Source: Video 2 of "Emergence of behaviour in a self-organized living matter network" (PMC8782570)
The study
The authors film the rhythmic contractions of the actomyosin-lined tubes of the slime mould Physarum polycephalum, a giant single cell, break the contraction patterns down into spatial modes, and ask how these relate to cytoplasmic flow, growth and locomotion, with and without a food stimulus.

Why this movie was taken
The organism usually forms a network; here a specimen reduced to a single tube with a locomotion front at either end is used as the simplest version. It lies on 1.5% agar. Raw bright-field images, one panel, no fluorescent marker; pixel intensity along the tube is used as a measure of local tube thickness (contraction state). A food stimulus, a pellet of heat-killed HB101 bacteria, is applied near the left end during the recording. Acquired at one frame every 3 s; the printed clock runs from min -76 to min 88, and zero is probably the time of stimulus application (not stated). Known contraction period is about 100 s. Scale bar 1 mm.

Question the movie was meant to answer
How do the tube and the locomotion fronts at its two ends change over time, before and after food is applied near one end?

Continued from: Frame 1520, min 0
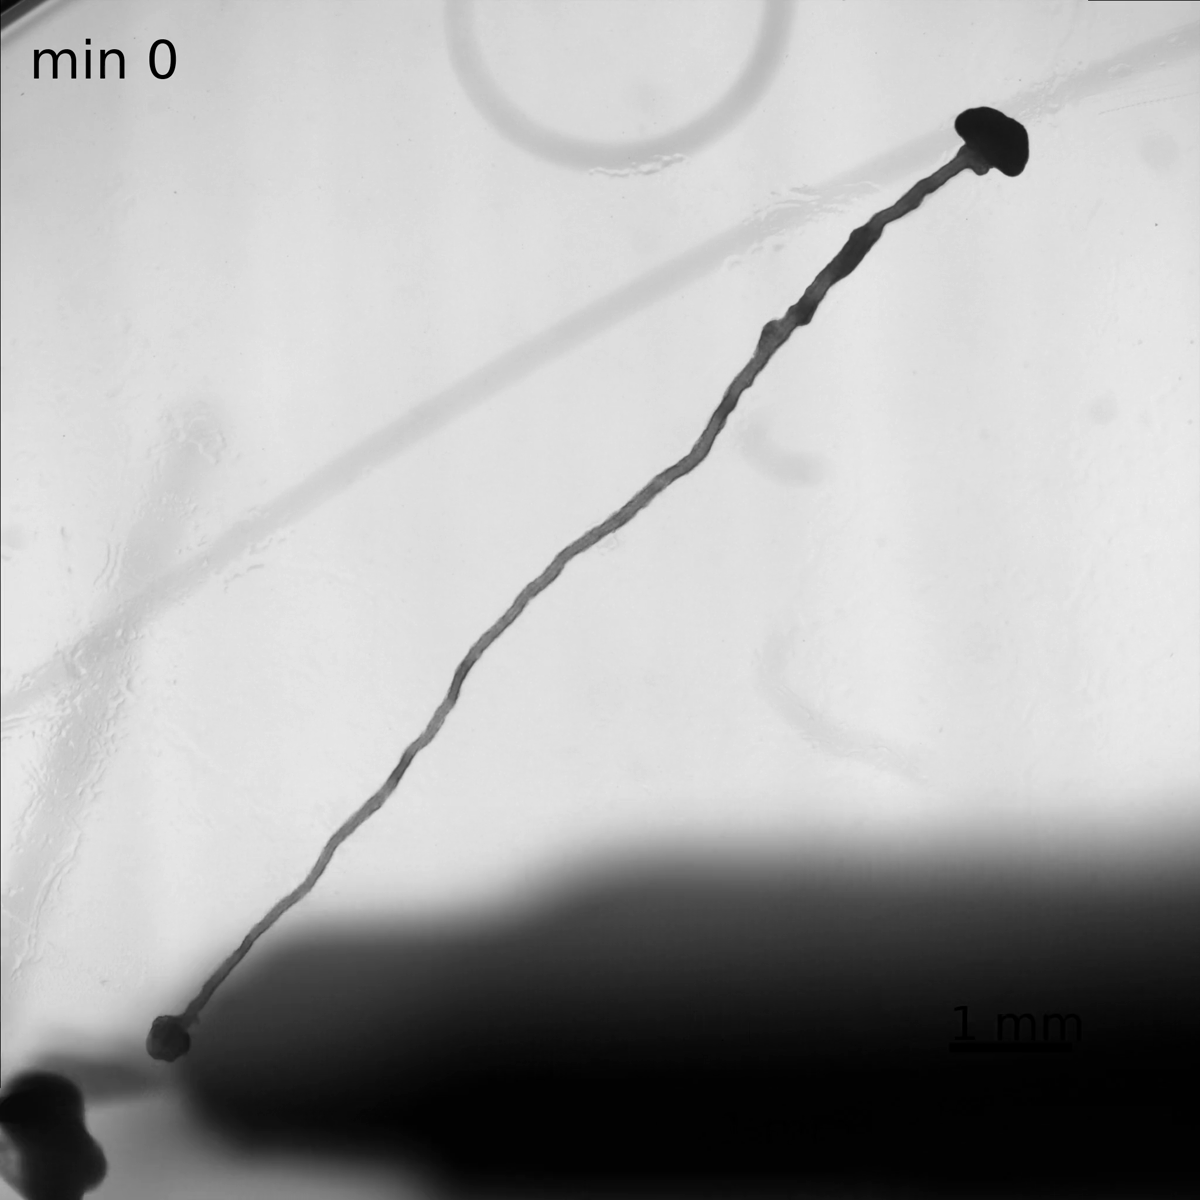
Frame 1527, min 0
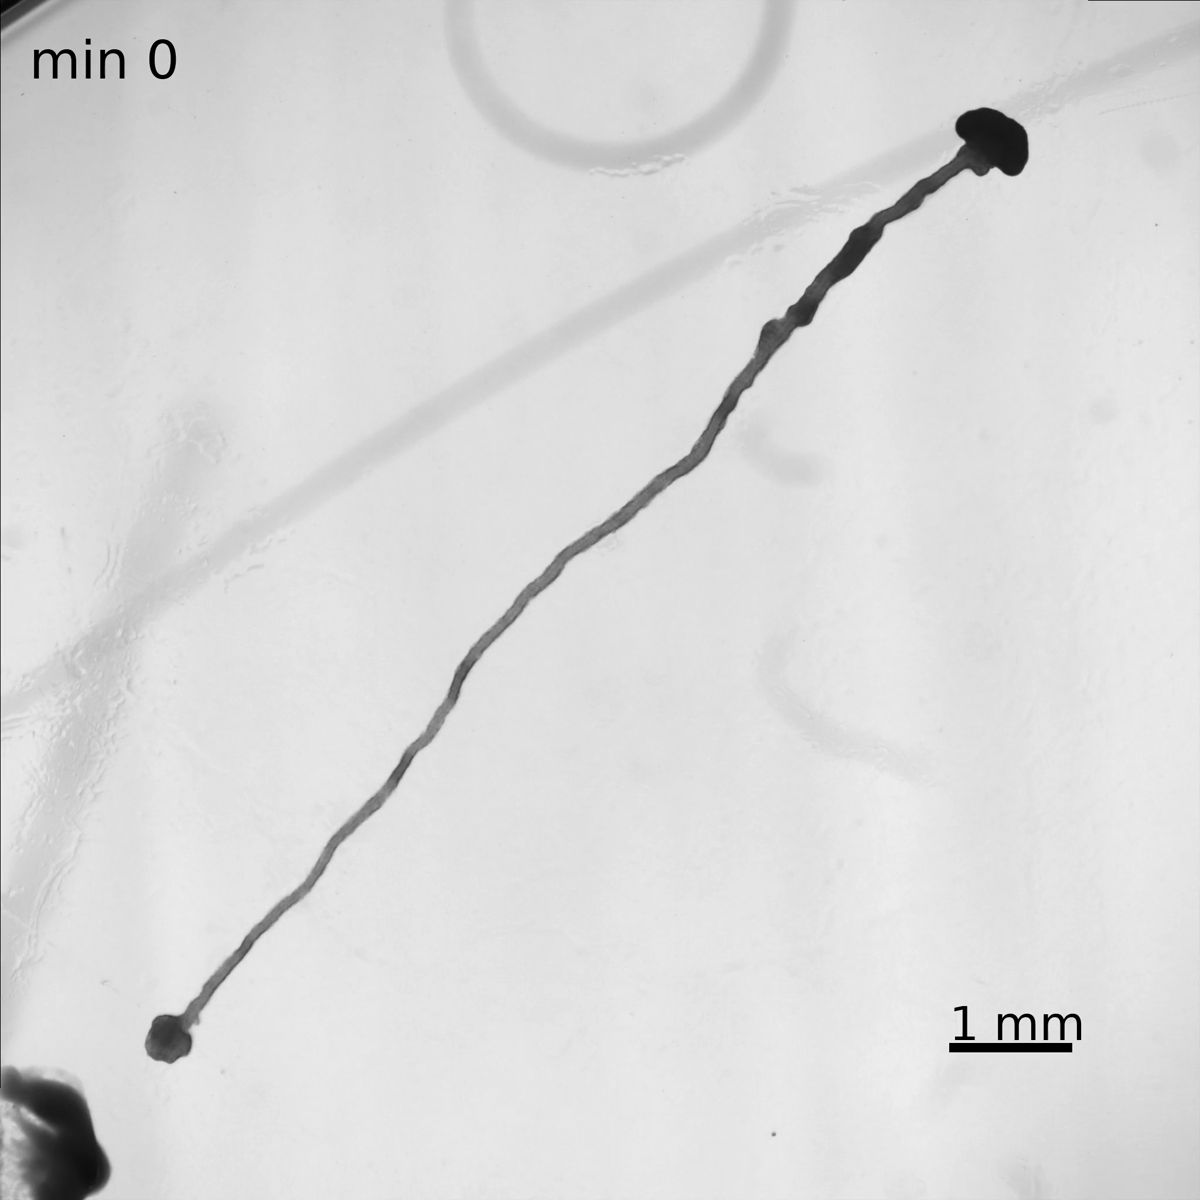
The cell has still not visibly responded, but the food source is now in place. The tool has withdrawn, leaving the pellet about 0.6 mm beyond the left cap with a sharper outline, probably because it now rests on the agar. From that contact, soluble attractants can start to diffuse. Small molecules would probably need several minutes to reach the cap in quantity, or a few contraction cycles, although traces could arrive sooner.

The tube remains in the same slim phase, with the store behind the right cap and both caps essentially unchanged, so only seconds have probably passed. The left cap looks paler again without the tool over it, confirming that its darkening was shadow rather than filling. The tube has not been shifted or kinked, so placing the pellet caused no obvious mechanical damage, though a subtler touch response cannot be excluded. The cell therefore enters the stimulus period with its larger cytoplasmic reserve at the end farthest from the food.

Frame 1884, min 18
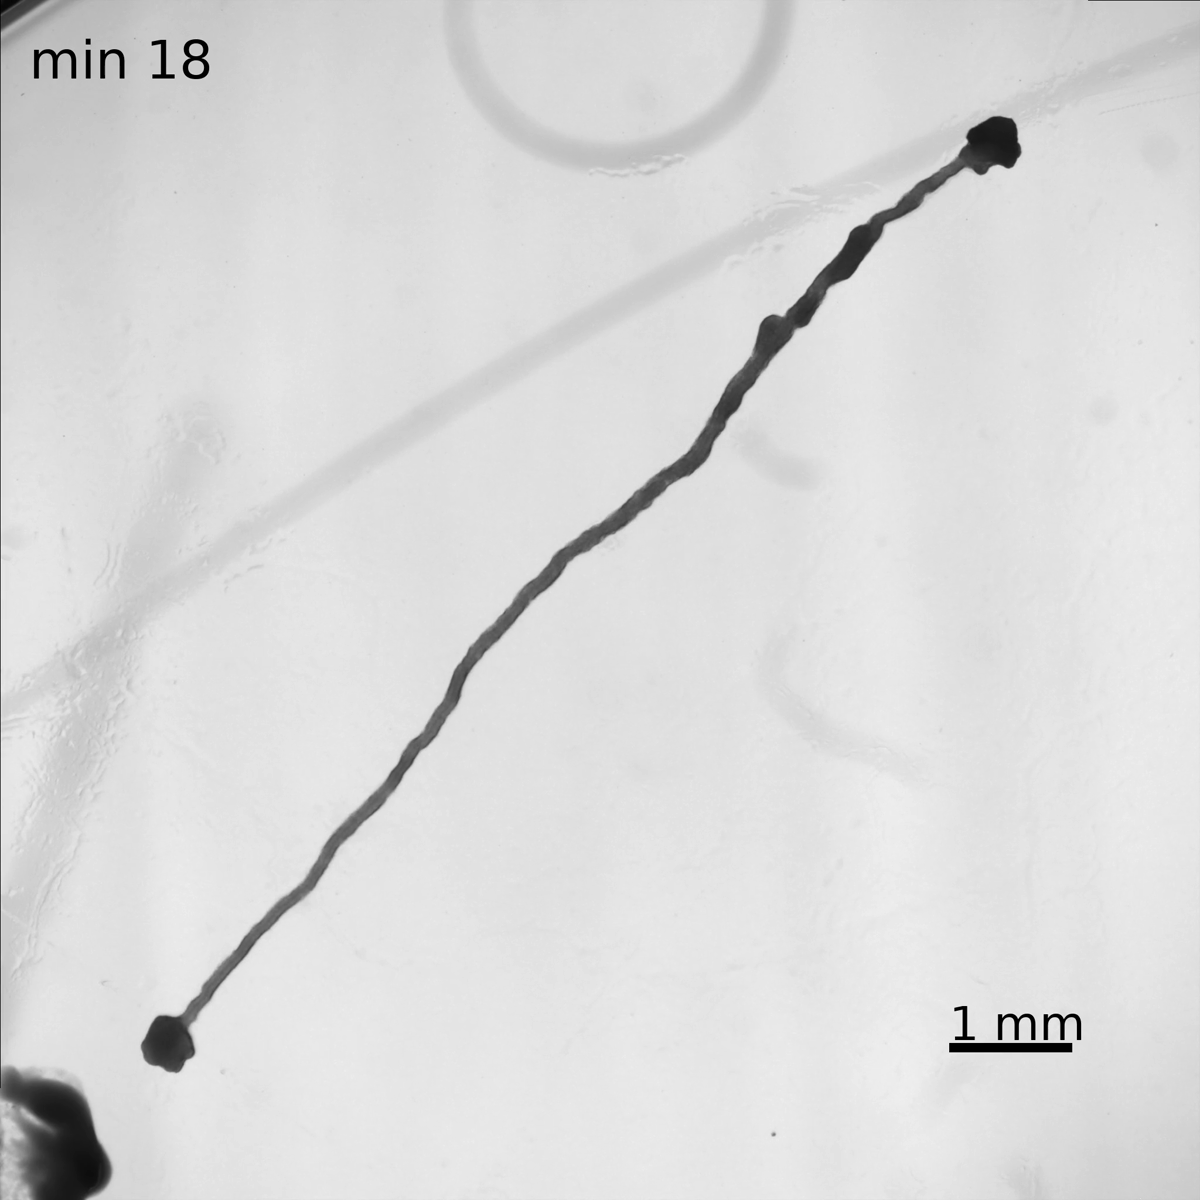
The cell reverses its balance: the richer right end empties first, and the end nearest the food begins to gain only later. The right cap stops growing at about the time of feeding and then loses volume cycle after cycle. It is down by roughly a fifth in area by min 15 and by more than a quarter by min 18. Its cytoplasm at first stays nearby, fattening the bud nearest the middle, the middle and the tube behind the store, while the left cap and left half remain pale. From about min 12 to 15 the left cap becomes denser and larger, and by min 18 the left half is filling too.

The rhythm itself falters in between. Around min 12 to 16 the tube's swings shrink to between a quarter and a half of their size at feeding along the whole length, and the left half and right-hand stretch lose their shared timing. The cell is probably resetting the coordination of its contractions.

The left cap's delay fits attractant diffusing across the gap. In a model of related plasmodia, a local cue softens the actin cortex and draws more cytoplasm there (PMC6478327). The right cap's loss starts too early for that, within the first cycles and at the far end. A touch response, a fast signal or a spontaneous turn already under way remains possible. The left edge has advanced only about 0.06 mm, so this is redistribution rather than migration.

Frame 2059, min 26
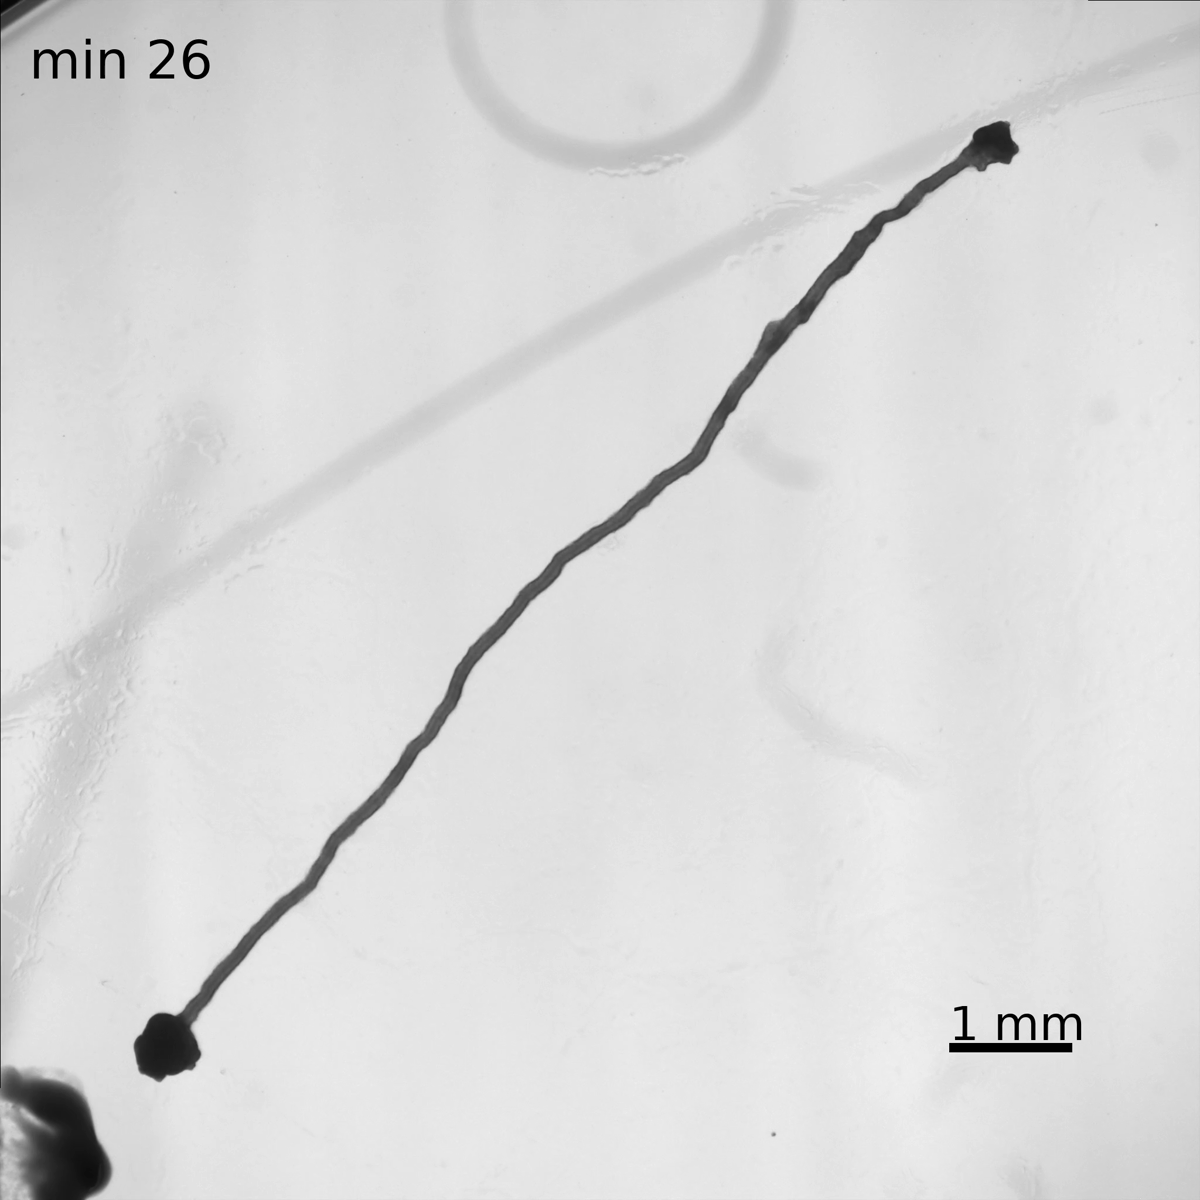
The cell now sends its contraction wave toward the food, and net cytoplasm follows. The rhythm has come back strongly but in reverse: the right-hand stretch fills and squeezes first and the left half follows about 40 s later, in a faster cycle of roughly two minutes. Before feeding, when the right end was growing, the left half led. A wave running this way would press endoplasm toward the left cap.

The left cap grows steadily from about 0.44 to 0.54 mm across and becomes much denser. It dips with each cycle, but every peak is higher, so this is net filling. The left half also fattens by about a fifth on average.

The right cap shrinks by about a fifth in area, ending angular with a paler base, as if its cortex is crumpling over lost volume. The store behind it, in place since about min -51, drains by nearly a fifth on average. Its bulges look almost flat at the end partly because that stretch is caught slim.

Attractant has probably softened the left cortex, reset the phase, or both, although a spontaneous reversal cannot be excluded. The left cap still swells as a compact mound, but its edge has moved nearly 0.1 mm, closing the gap to the pellet from about 0.57 to 0.49 mm.

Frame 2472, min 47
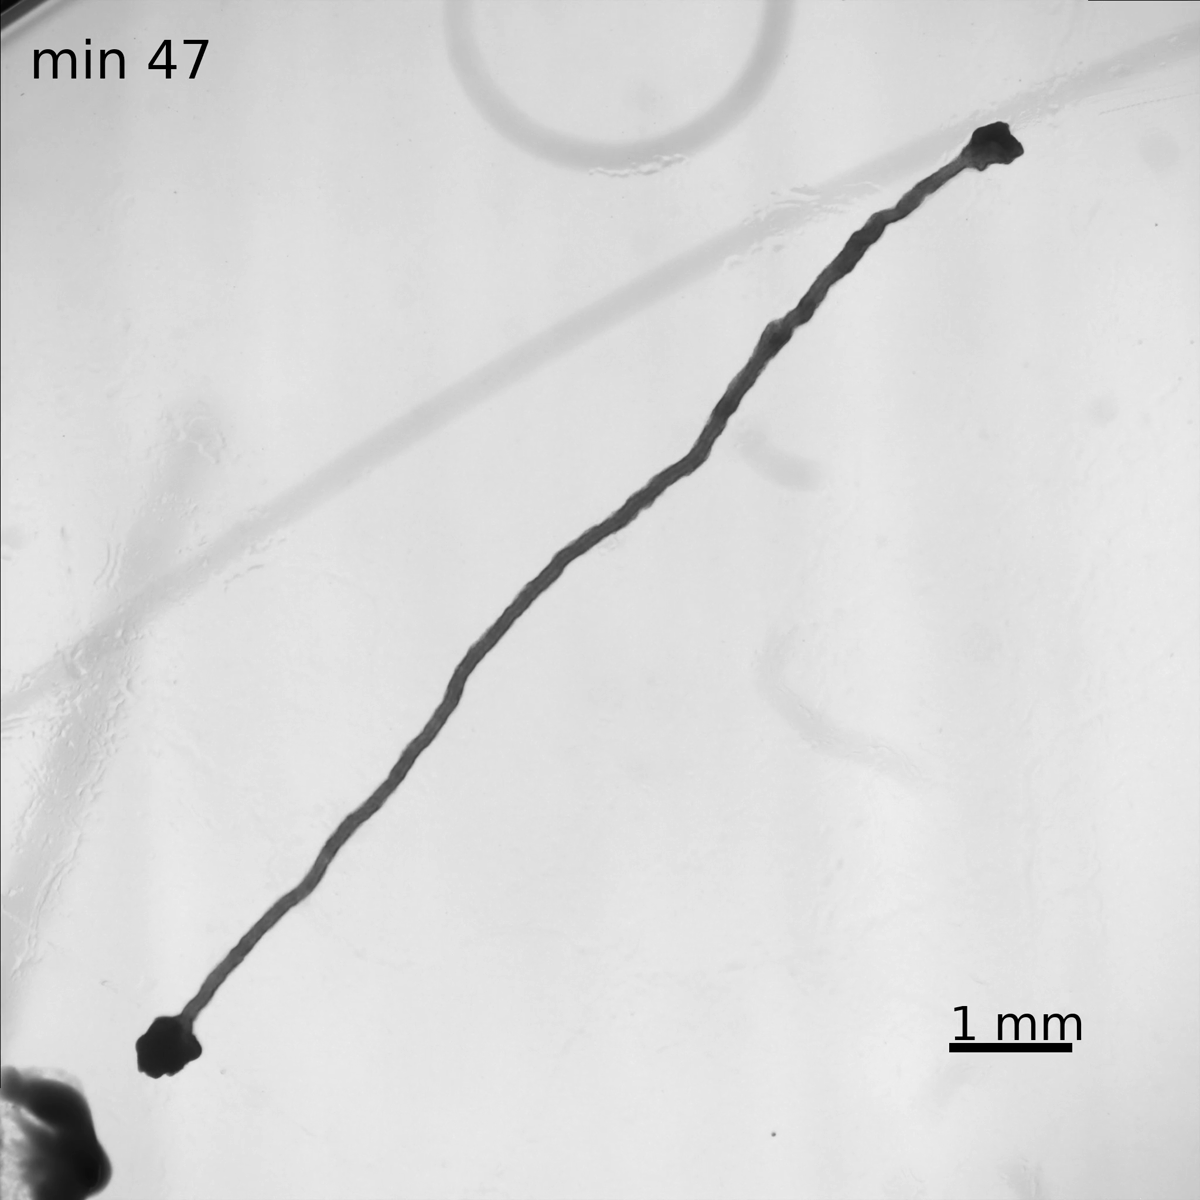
The food-side gain has stalled: the cell keeps enlarging its left cap until about min 30 to 34, holds it near that size until about min 37, then draws some of the cytoplasm back. At its peak the cap is broader and more lobed, nearly twice its area at feeding, and the adjoining tube stays full. While the cap is large, the left half barely pulses, swinging by under a tenth, whereas the right-hand stretch swings by about a third. The left tube may be held open by the filled cap or be contracting only weakly there.

The lead of the right-hand stretch fades over the same period and is gone by about min 44, so the directional drive has weakened. From about min 40 the cap and the tube beside it both shrink over several cycles, so the cap is probably returning endoplasm rather than being filled by a squeeze. The store behind the right cap, lowest around min 37, refills at its old sites, its bud darkens and the right cap ends slightly broader.

The left cap ends near its min 26 size, still far larger than before feeding. Its edge comes within about 0.5 mm of the pellet, having closed nearly a quarter of the original gap, and then stops. Attractant has probably biased filling without producing a steadily expanding front.

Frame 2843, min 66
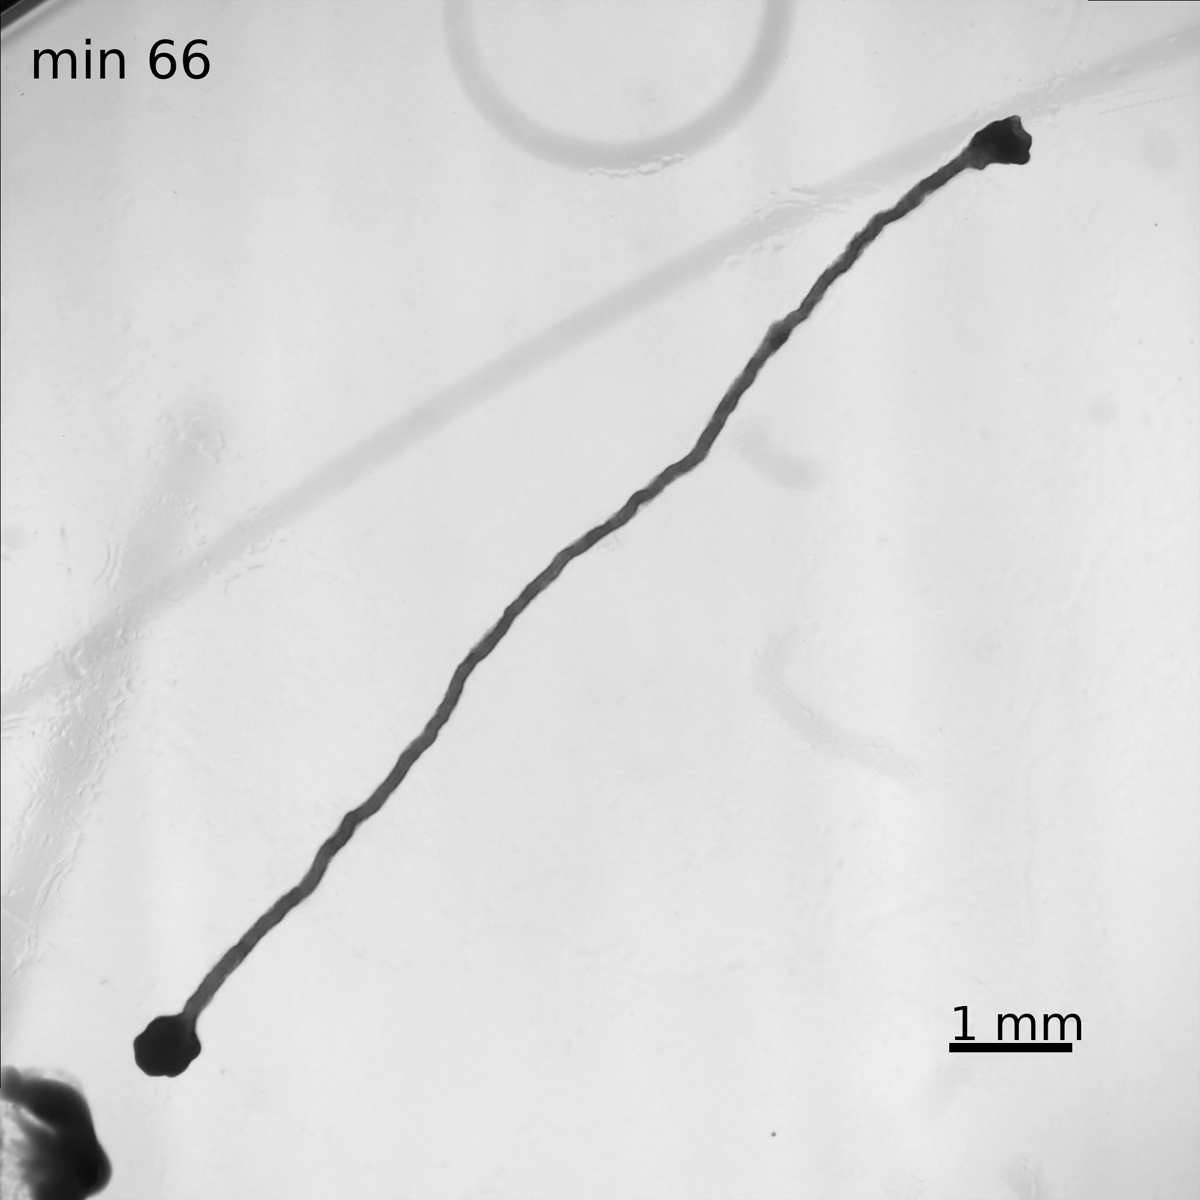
The cell is now emptying its tube into both ends, so the food-side end no longer gains alone. Up to about min 53 the store behind the right cap is still filling while the left cap shrinks by about a tenth in area, with the left half now leading the contraction. The store then slims until it is nearly as narrow as the middle, and the bud shrinks with it. Averaged over the cycles, that stretch loses about 30 percent in 13 minutes, some six contraction cycles, so this is net drainage, and the middle drains too. By the end of the interval the lead has passed back to the right-hand stretch.

The right cap's base thickens and its lobed edge moves outward by about 0.1 mm, mostly after min 53. The left cap recovers and becomes smooth and round, as if endoplasm has filled out its lobes, but barely moves toward the pellet. The drained tube looks wavier, probably because its gel wall puckers as it loses volume.

Growth away from the food weakens my idea of a sustained attractant bias: the left cortex may be softer, but the cell has not committed to that end.

